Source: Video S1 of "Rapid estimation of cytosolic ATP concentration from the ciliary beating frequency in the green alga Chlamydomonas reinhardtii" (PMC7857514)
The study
The authors work with the biciliate green alga Chlamydomonas reinhardtii. They treat cells with a nonionic detergent to make demembranated "cell models": dead cells without membranes whose ciliary axonemes are kept and whose cell bodies stay inside the cell wall. They supply ATP to these models under different buffer conditions and measure ciliary beating frequency, to calibrate it against ATP concentration.

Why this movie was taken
It is one of four movies of wild-type cell models in the modified reactivation buffer (15 mM Mg2+, ATP and ADP at 20:1), each at a different ATP concentration. This one has the lowest of the four, 0.2 mM ATP with 0.01 mM ADP; the others have 0.5, 1.5 and 2.0 mM ATP. Single panel, apparently dark-field microscopy (the method for this movie is not stated), with no fluorescent marker. Frame interval, playback speed and scale are not given, and no clock or scale bar is visible.

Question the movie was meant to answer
Do the cell models show motility at this ATP concentration in this buffer, and if so, what kind?

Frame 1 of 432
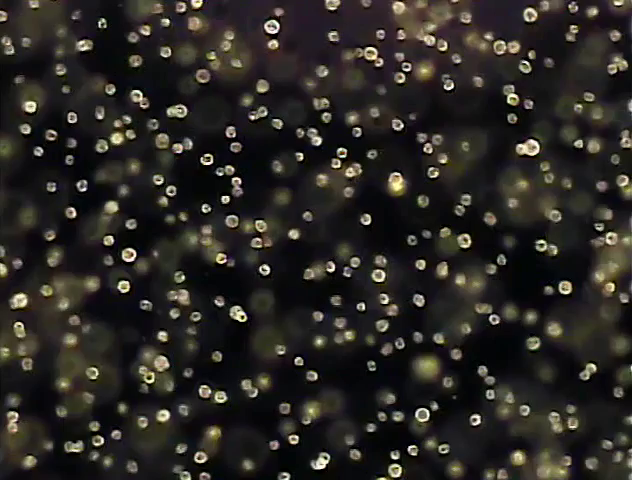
These are dead Chlamydomonas cells whose two cilia may still be able to work as motors. Detergent has removed the membranes, leaving each cell body inside its wall with the axonemes attached, so the dyneins now draw on whatever nucleotide is in the buffer. In a living cell, dynein arms hydrolyse ATP to slide neighbouring doublet microtubules. Structural links and regulation by the central pair and radial spokes turn that sliding into bending, and the two cilia pull the cell forward in a breaststroke. Beat frequency rises with ATP over the lower part of its range, which is why it can serve as an ATP gauge. The test here is whether 0.2 mM ATP, with 0.01 mM ADP and 15 mM Mg2+, is enough to drive beating and, if so, whether the models swim or only jiggle.

The preparation holds hundreds of separate, rounded models, and their bright rims with darker centres, produced by scattered light, fit bodies still held within their walls. Blurred ones lie at other depths, and a few touch or overlap. The cilia are not resolved at this scale, so motility will have to be read from movement of the bodies. One still cannot show whether any axoneme is active.

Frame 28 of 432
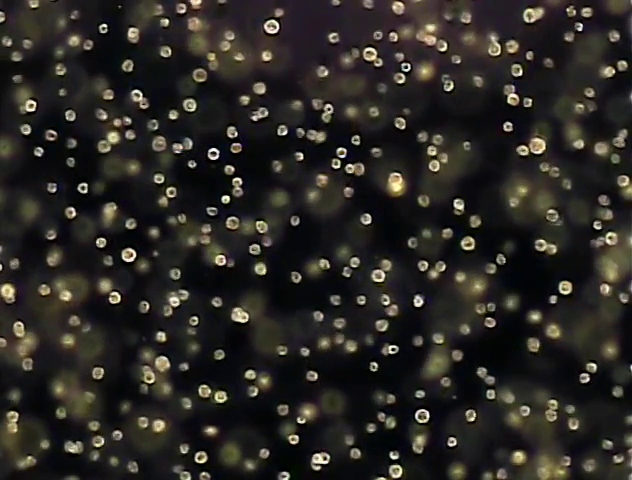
At least some axonemes are being driven by 0.2 mM ATP, because a subset of the models propel themselves while close neighbours stay put. One travels a small, nearly closed loop about a body-width or so across. Another follows a bent arc, and others creep steadily in different directions. Shared flow or stage drift would carry neighbours together, and Brownian jostling of bodies this size would not produce such persistent turning. ATP-powered dynein sliding, converted to ciliary bending, is the best explanation, although the beat itself is unresolved.

The tight curves suggest unequal pull from the two cilia: one may be lost, inactive or beating more weakly. In other work, cells or models with only one working cilium tend to turn in circles. Many models hold position throughout. They may be stuck to the glass, damaged during extraction, or beating too weakly to move the body, so stillness alone does not prove inactive dyneins.

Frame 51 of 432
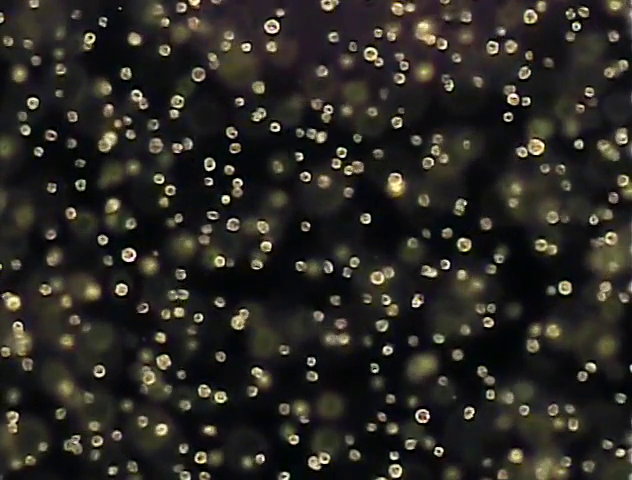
The axonemes are sustaining slow, continuous propulsion, and for many active models that propulsion goes into turning rather than net travel. One model in the left-centre group traces most of a loop about one body diameter across, returning close to its start. Several others bend through similar arcs, with no obvious stops or bursts. A few creep along straighter paths for about a body diameter, while bodies right beside the movers hold position.

Some models loop clockwise and others counterclockwise, even within this small area. That makes a common swirl in the fluid still less likely and favours an asymmetry within each model. One cilium probably outpulls the other because its partner is lost, damaged or beating more weakly at 0.2 mM ATP. Since a model may lie either way up, turning direction alone cannot identify the stronger cilium. Drag from the nearby glass could also curve the paths. Beat frequency remains unreadable from these slow body movements.

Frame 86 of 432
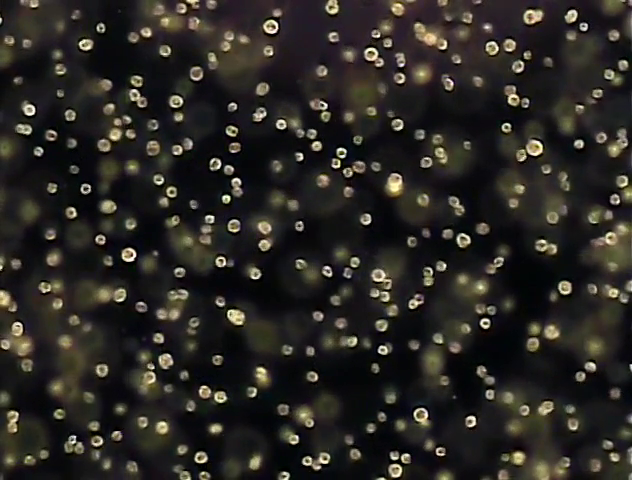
The same models are now completing whole laps, so the imbalance between their two cilia looks stable rather than a passing stumble. In the left-centre group, one model circles clockwise most of the way back to its starting point, at about 38 frames per lap. Its neighbour just below turns the same way faster, at about 26 frames per lap, and begins a second turn. A third, farther up the group, closes a counterclockwise loop in a similar time, and a small model above a nearly still pair makes two tight counterclockwise laps at about 16 frames each. Most of these loops span about one body diameter, with no clear slowing, so dynein-driven propulsion is sustained over this interval.

A small nearby model behaves differently, creeping along a shallow arc for a few body widths, probably because its cilia are better matched. Other bodies close by stay fixed. Living Chlamydomonas can also glide on surfaces, but that depends on motors coupled to membrane glycoproteins along the cilium (PMC3679542). With the membrane extracted, gliding is unlikely, leaving axonemal beating as the best explanation.

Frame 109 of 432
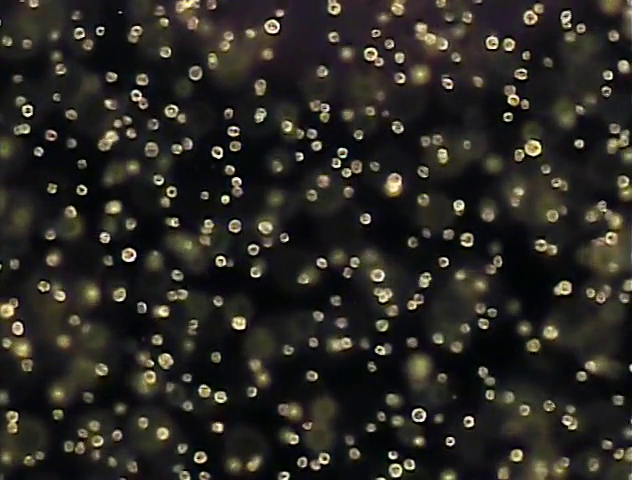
The looping models share one buffer, yet they turn at different rates and radii, so their individual axonemes probably set each path rather than ATP supply alone. In the centre-right group, one model runs down, across and back up past its neighbour, completing most of a counterclockwise loop about one body diameter wide. A model farther left in the same area turns the same way through only about half a wider loop. Between them, another creeps less than a body diameter along a shallow curve, while a bright-rimmed body beside it does not move.

Unequal damage could produce this spread, but the two cilia also differ intrinsically. In other reactivated models, calcium levels selectively weaken the cilium near the eyespot (cis) or the far one (trans). Calcium here is not stated, so this is only a possible contributor. A defocused body below the group also shifts sideways, perhaps swimming at another depth, though overlapping blur makes it less certain.

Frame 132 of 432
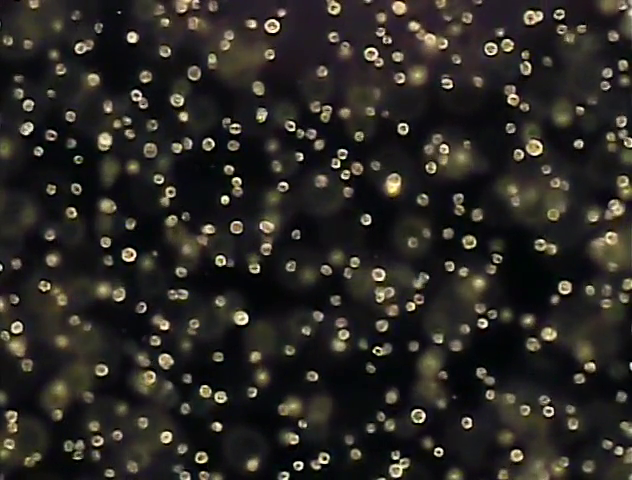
The axonemes keep their neighbouring models on separate courses at a steady pace, with no sign yet of ATP running short. In the left-centre group, one model goes left, up, over and back down in a nearly complete clockwise loop about one body diameter wide. The model just above it covers only about half a clockwise loop, and a third to its right makes a similar arc. They are probably some of the same circlers as before. A smaller model farther up bends the other way, counterclockwise, through a wider arc of a few body widths, while another creeps almost straight. Bodies among them hold position.

Wild-type Chlamydomonas normally swims along a left-handed helix (PMC7617974), so a loop might be a short-pitched helix seen along its axis. The fast circler's loop, nearly round in the first frames, now looks only about half as wide as it is long, and its slower upper neighbour's loop is narrower still. A circular path looks narrower when seen obliquely, so the plane of circling is probably tilting rather than lying flat against the glass. Unequal cilia would still produce it. At this ATP level, the models swim, but many gain little distance.

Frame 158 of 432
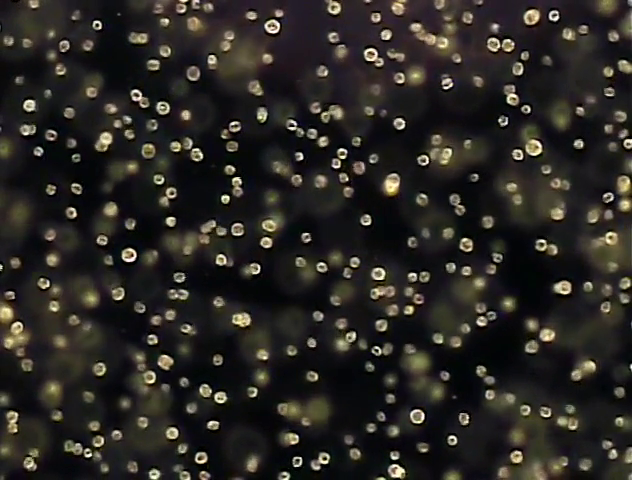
The axonemes are repeating the same lopsided drive lap after lap, and ATP supply shows no sign of failing. In the left-centre group, what appears to be the same fast circler goes down, left, up and back over to its starting point, one clockwise lap in about 26 frames, its previous pace. The model just above covers more than half of a slower clockwise loop.

To their right, the third model, which bent clockwise before, now moves back and forth along a narrow track with hardly any open loop. Its axonemes have probably not changed course; the likeliest reading is a tilted orbit now seen almost edge-on. Within a few body widths, other models bend counterclockwise, sweeping down, across and back up, while bodies among them stay fixed.

The fast circler's loop hardly shifts from place. Unequal cilia could hold it there, but it might also be pivoting on a cilium stuck to the glass. The broader arcs, which carry models to new positions, fit free swimming better. Either way, dynein is still doing work at 0.2 mM ATP, and the models differ mainly in how much becomes net travel.

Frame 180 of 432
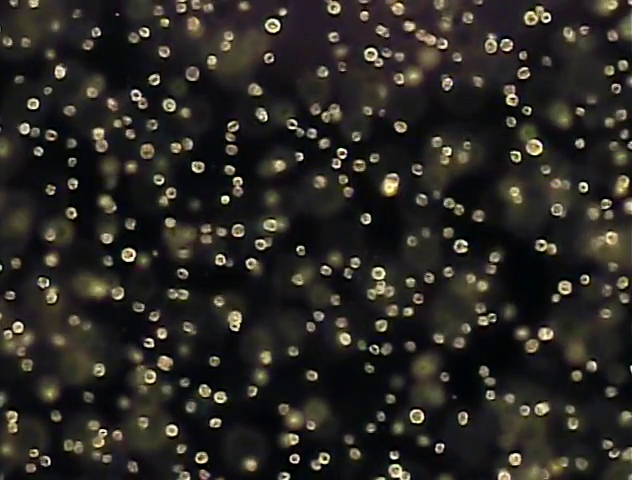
The models show two uses of the same axonemal drive: some turn on the spot while others swim freely between depths. In the left-centre group, one small model travels obliquely for one to two body diameters and dims until it is nearly lost from focus, so it is probably swimming out of the focal plane. A second crosses about two body diameters on a shallow course, passing into a blurred body's outline. Neither can be pivoting on a stuck cilium, so dynein at 0.2 mM ATP yields real travel when the drive is better balanced.

Just beside the departing model, a neighbour completes a counterclockwise lap in about 22 frames, and it brightens and dims as it goes round, so its loop probably tilts through the depth of the sample. The familiar clockwise circler covers most of its loop. Lower down, two touching bodies change from side by side to one below the other. One may be beating around its partner, or the pair turning together. The pace gives no hint of ATP depletion.

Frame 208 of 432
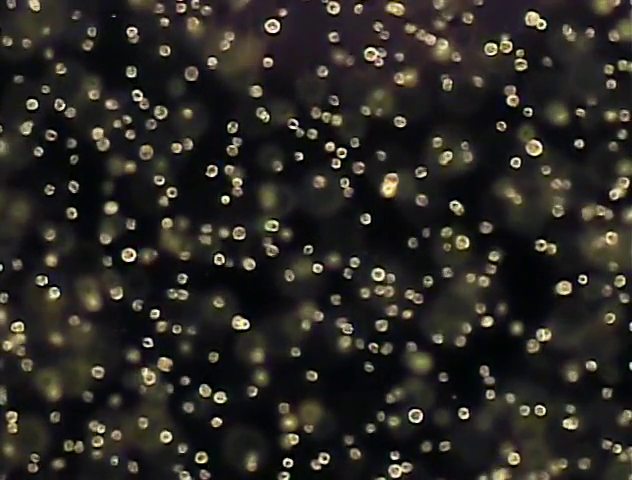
The axonemes keep supplying steady but uneven drive, and the circlers show no clear loss of pace. In the left-centre group, one model finishes a tight clockwise lap in about 28 frames, close to its earlier pace, while its upper neighbour covers much of a clockwise loop. Farther left, another model makes a counterclockwise lap in about the same time beside a nearly stationary body. The model near the group's right edge, which bent clockwise early on and then ran along a narrow track, now opens its loop counterclockwise. An orbit that has tilted past edge-on would look exactly like this, so apparent turning sense need not be a fixed property of a model's cilia.

The touching pair gives another clue: the smaller model swings about a quarter turn counterclockwise, from below its larger partner to beside it, while the larger one shifts only slightly. That favours the smaller model's axonemes pushing it around a poorly mobile partner, though a jointly turning pair pivoting near the larger body remains possible.

Useful travel stays slow even when the path is straight. One model creeps just over a body diameter on a shallow course toward a row of still bodies, which suggests better-balanced cilia working at limited ATP.

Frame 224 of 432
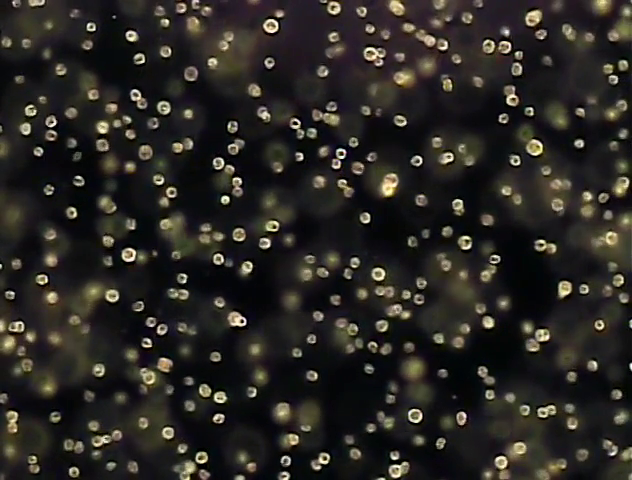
The axonemes are still turning ATP into steady rotation, and the tightest circler has kept its quick lap since the recording began. Just above a nearly still pair in the left-centre group, it goes up, left, down and back right, closing a counterclockwise loop in 16 frames, within less than a body diameter. That is several times faster than some neighbours, but need not mean faster beating. Turning rate depends largely on the difference in pull between the two cilia, so a model driven mainly by one could spin quickly yet go nowhere.

Slower neighbours cover about half a lap: two adjacent models sweep left or down and then right, counterclockwise, while another pair farther up bends clockwise. One more arcs about a body diameter until it sits between two others. Several bodies alongside stay fixed.

The touching pair now shifts together by a fraction of a body diameter, with little rotation. That strengthens the case for physical attachment and means the larger partner is not firmly stuck. Nothing suggests that ATP is running out.

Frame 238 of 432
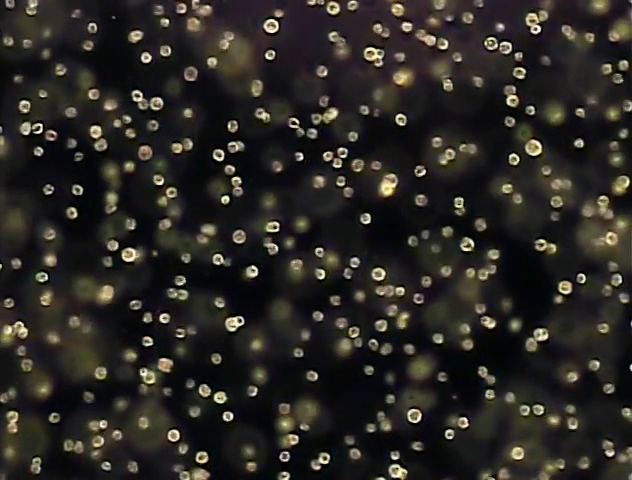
The axonemes are still driving turning at an unreduced pace, and the touching pair now seems to be rotating as one unit. In the left-centre group, the smaller body changes from slightly below its partner's level to slightly above it, a partial counterclockwise turn. This time the larger body moves down while the smaller stays nearly in place. That weakens my earlier preference for a small model pushing around a poorly mobile partner. They are probably stuck together, though which cilia drive the turn is unresolved.

Above a nearly still pair, one model nearly closes a counterclockwise loop in 14 frames, within less than a body diameter. Two adjacent models continue through about half a counterclockwise loop, while others higher up bend clockwise. Near the group's left edge, another shifts slightly and blurs progressively, probably swimming out of focus. Strong local rotation but modest travel still fits unequal ciliary drive rather than failing ATP.

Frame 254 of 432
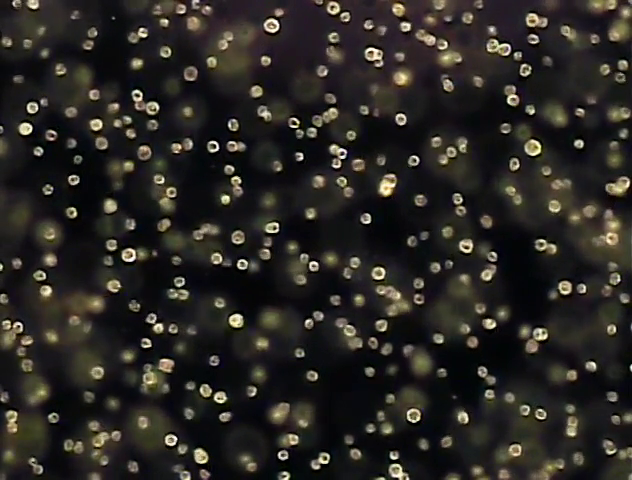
The axonemes keep the tight circlers turning at an unchanged rate, so their imbalance in pull is holding from lap to lap. In the left-centre group, the model above the nearly still pair closes another counterclockwise loop in 16 frames. Two adjacent models near the group's lower edge cover a little over half a counterclockwise loop. Farther up, one neighbour still bends clockwise, but the fast circler beside it, clockwise until now, moves up and left along a nearly flattened track. Its orbit has probably tilted until it is seen edge-on. There is still no sign of ATP depletion.

The touching pair turns further: the smaller model swings counterclockwise to the top of its larger partner, then slides into its outline until the two look like one round body. They have probably rotated out of the image plane so that one lies over the other. This fits an attached pair turning in three dimensions, as two bodies with unequal ciliary drive could do, although the smaller climbing over its partner is also possible.

Farther left, a model emerges from overlap with a blurred body and sharpens, consistent with slow swimming between depths.

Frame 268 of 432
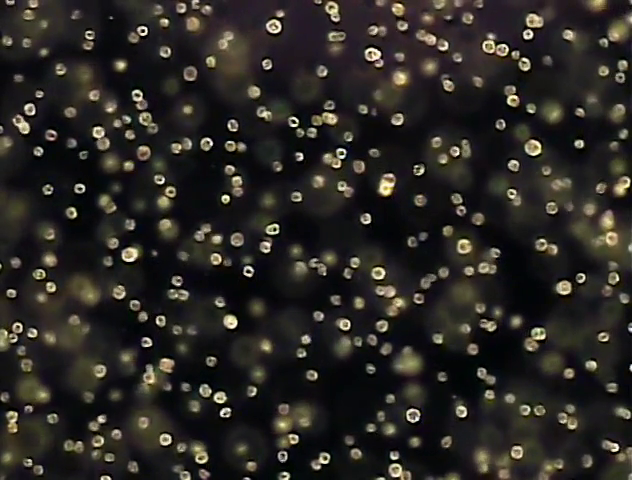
The axonemes hold the tightest circler to the same rhythm it has kept from the start, so the unequal pull looks built into each model rather than a passing lapse. In the left-centre group, the model above the nearly still pair almost closes its counterclockwise loop in 14 frames. The two adjacent models at the group's lower edge turn the same way at about 25 frames per lap: one goes up, left and down, while the other swings right and up, each covering about half a loop. Farther right, another makes half a clockwise loop, so both senses persist side by side.

The former fast clockwise circler, close to that clockwise turner, travels obliquely for about a body diameter, then nearly halts while staying in focus. Its loop has been flattening, so it has probably reached the end of an orbit seen almost edge-on, where most of its motion would be along the line of sight. A loss of drive or a touch on the glass would also stop it, but with its neighbours still moving, a general shortage of ATP is unlikely.

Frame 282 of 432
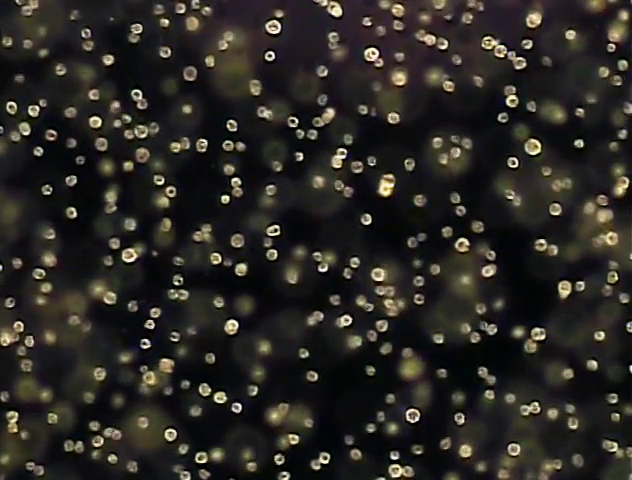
Each model's axonemes keep their own drive, with the tightest circler still holding pace. In the left-centre group, the model above the nearly still pair goes right, up, left and down, through about nine-tenths of a counterclockwise lap in 14 frames. The two adjacent models to its left continue through roughly a quarter to half a counterclockwise loop, while one farther right bends clockwise. What is probably the model that nearly halted creeps left and then curves down, which is the start of a counterclockwise turn, although it circled clockwise earlier. Its orbit has probably tilted past edge-on, so that the same steady swimming is now seen from its other face.

Contact between models does not always mean attachment. In the upper part of the group, two bodies begin nearly touching, then the upper one moves most of a body diameter away while the lower barely shifts. It was probably swimming past or only weakly stuck. Well above them, a blurred model travels about a body diameter left and sharpens, consistent with swimming into the focal plane. At 0.2 mM ATP, dynein still supports both circling and modest net travel.

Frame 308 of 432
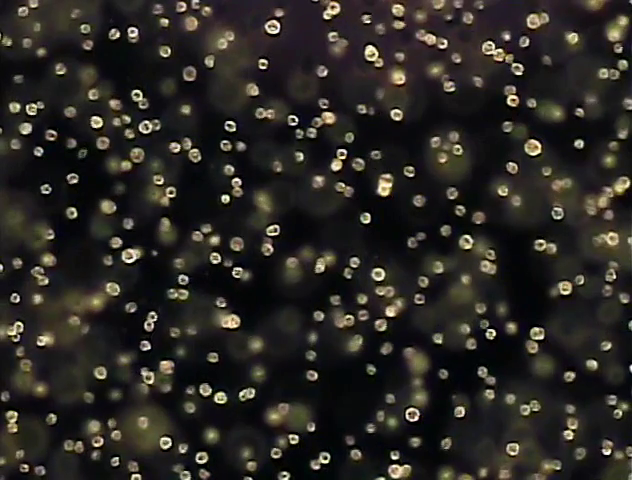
The axonemes are still driving the tight circlers, and crowding now brings one looping model into contact with a neighbour. In the left-centre group, the model above the nearly still pair makes about one and a half counterclockwise laps, still at about 16 to 17 frames each, while a lower-edge model makes about one. There is no slowing, and so no evidence that ATP is running out. The tight circler's loop has drifted far enough for its lower side to start brushing the still pair.

Between these models and the group's right edge, a model goes left, down, right and then up, reaching a neighbour that barely shifts. On the way, it crosses a blurred looping model, and the two separate again, so they probably pass at different depths. The neighbour it reaches is probably held at the glass or too weakly driven to move. Whether these two stick or separate is not yet clear.

Farther left, two nearly touching bodies merge into one outline and then reappear as two. This fits one passing over the other, though rotation of an attached pair would look similar. Another model continues clockwise, so opposite turning senses still coexist in the same buffer.

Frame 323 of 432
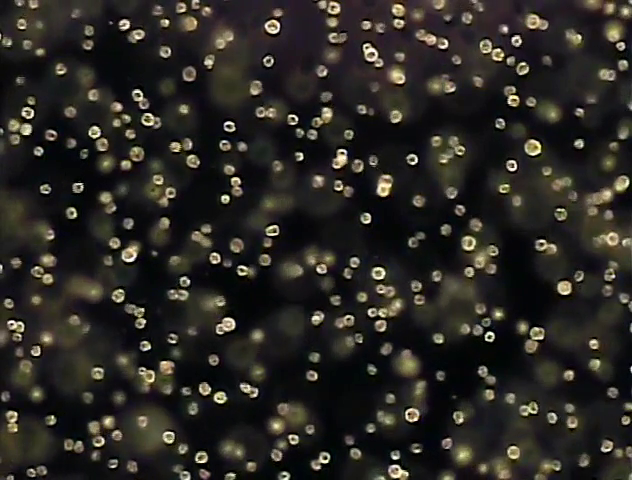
The axonemes keep driving the tight circlers at their usual pace. In the left-centre group, the model above the nearly still pair goes left, down, right and up, almost closing its counterclockwise loop in about 15 frames, although the bottom of its loop now touches the pair. ATP supply therefore looks adequate.

The model that had reached its neighbour near the group's right edge keeps its turning sense: it moves right into the neighbour's outline, merges with it, then emerges up and left while the neighbour hardly moves. It probably swam over or under it, though a loose tether remains possible. By contrast, the larger and smaller bodies that had overlapped since before separate into two outlines as the smaller swings counterclockwise around the larger, as an attached pair would.

Farther left, two stacked models sweep up and left together until the upper meets a fixed body. Their shared motion suggests they are attached, although similar loops in step could look the same.

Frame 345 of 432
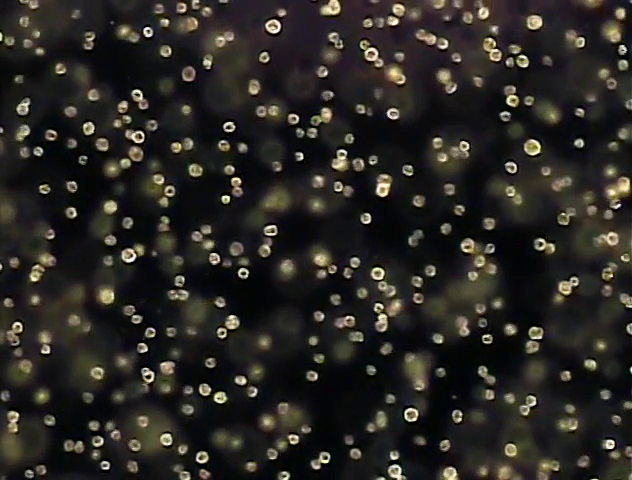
The axonemes keep their rhythm, but one pair I thought was attached probably is not. Farther left in the left-centre group, the two stacked models move down and right together, then part as the upper turns left and the lower continues right, leaving a clear gap. Their earlier shared sweep more likely reflected similar loops in step, or a contact too weak to resist ciliary drive.

The model above the nearly still pair makes about one and a half counterclockwise laps at roughly 15 frames each, so there is still no sign of ATP depletion. Other models turn the same way on wider loops: one goes up, left and down through about three-quarters of a lap, another through about half. Near the top of the group, a model instead travels down and left for over a body diameter along a shallow path, as better-balanced cilia would allow.

Lower left, a sharp model drifts left while a blurred one moves right until they overlap, probably at different depths.

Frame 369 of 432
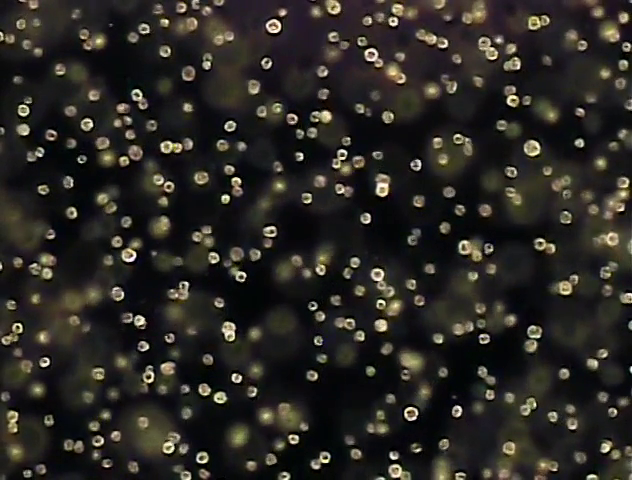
The axonemes are still delivering directed thrust late in the recording, and one model converts it into real travel. In the left-centre group, it leaves a still, larger body and moves on a shallow path for over two body diameters, losing and regaining focus on the way. It starts slowly, speeds up, then eases as it reaches an unmoving neighbour. The slow start may reflect a weak contact giving way, though a change in orientation could look the same. Better-matched cilia would explain the path.

The tight circler above the nearly still pair makes about one and a half counterclockwise laps at its usual pace, still brushing one of them on each pass. One neighbour completes about three-quarters of a counterclockwise loop while another bends clockwise through half a lap.

A larger and a smaller body turn counterclockwise about each other, both shifting, as an attached pair would. They first stand slightly apart and then close up, so a flexible link is likelier than a rigid one. At the group's left edge, a sharp model separates from a blurred one, probably having swum into focus. ATP still appears sufficient.

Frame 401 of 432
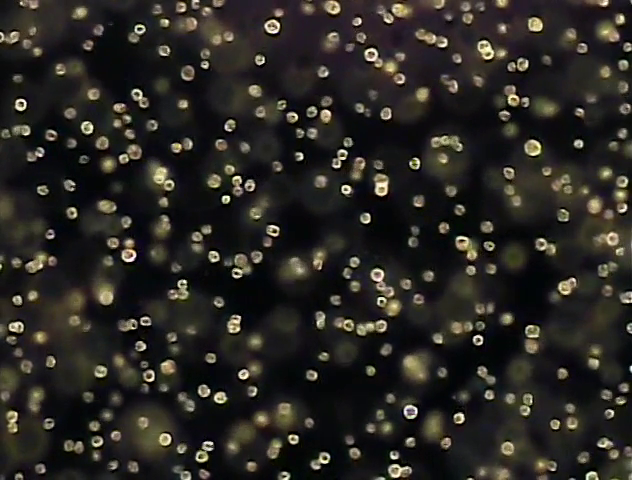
The axonemes are still strong enough late on to move models several body diameters and between depths. In the left-centre group, one model travels left and slightly down for about five diameters. It merges with a hazy, defocused body and then comes out nearly sharp on the far side, so it probably swam over or under that body rather than joining it. Nearby, a blurred model sharpens as it moves left for two to three diameters, stopping short of a fixed pair.

Another leaves a row of neighbours, arcs left, down and then right, counterclockwise, and overlaps the upper body of a stationary pair. It blurs while that pair stays put, so it is probably passing at another depth rather than docking. A model lower left makes half a clockwise arc and also defocuses. A curved path can therefore carry a depth component, as part of a helix would, so flat circling near glass does not explain every arc.

The tight circler completes about two counterclockwise laps at its earlier pace, with no hint of ATP depletion.

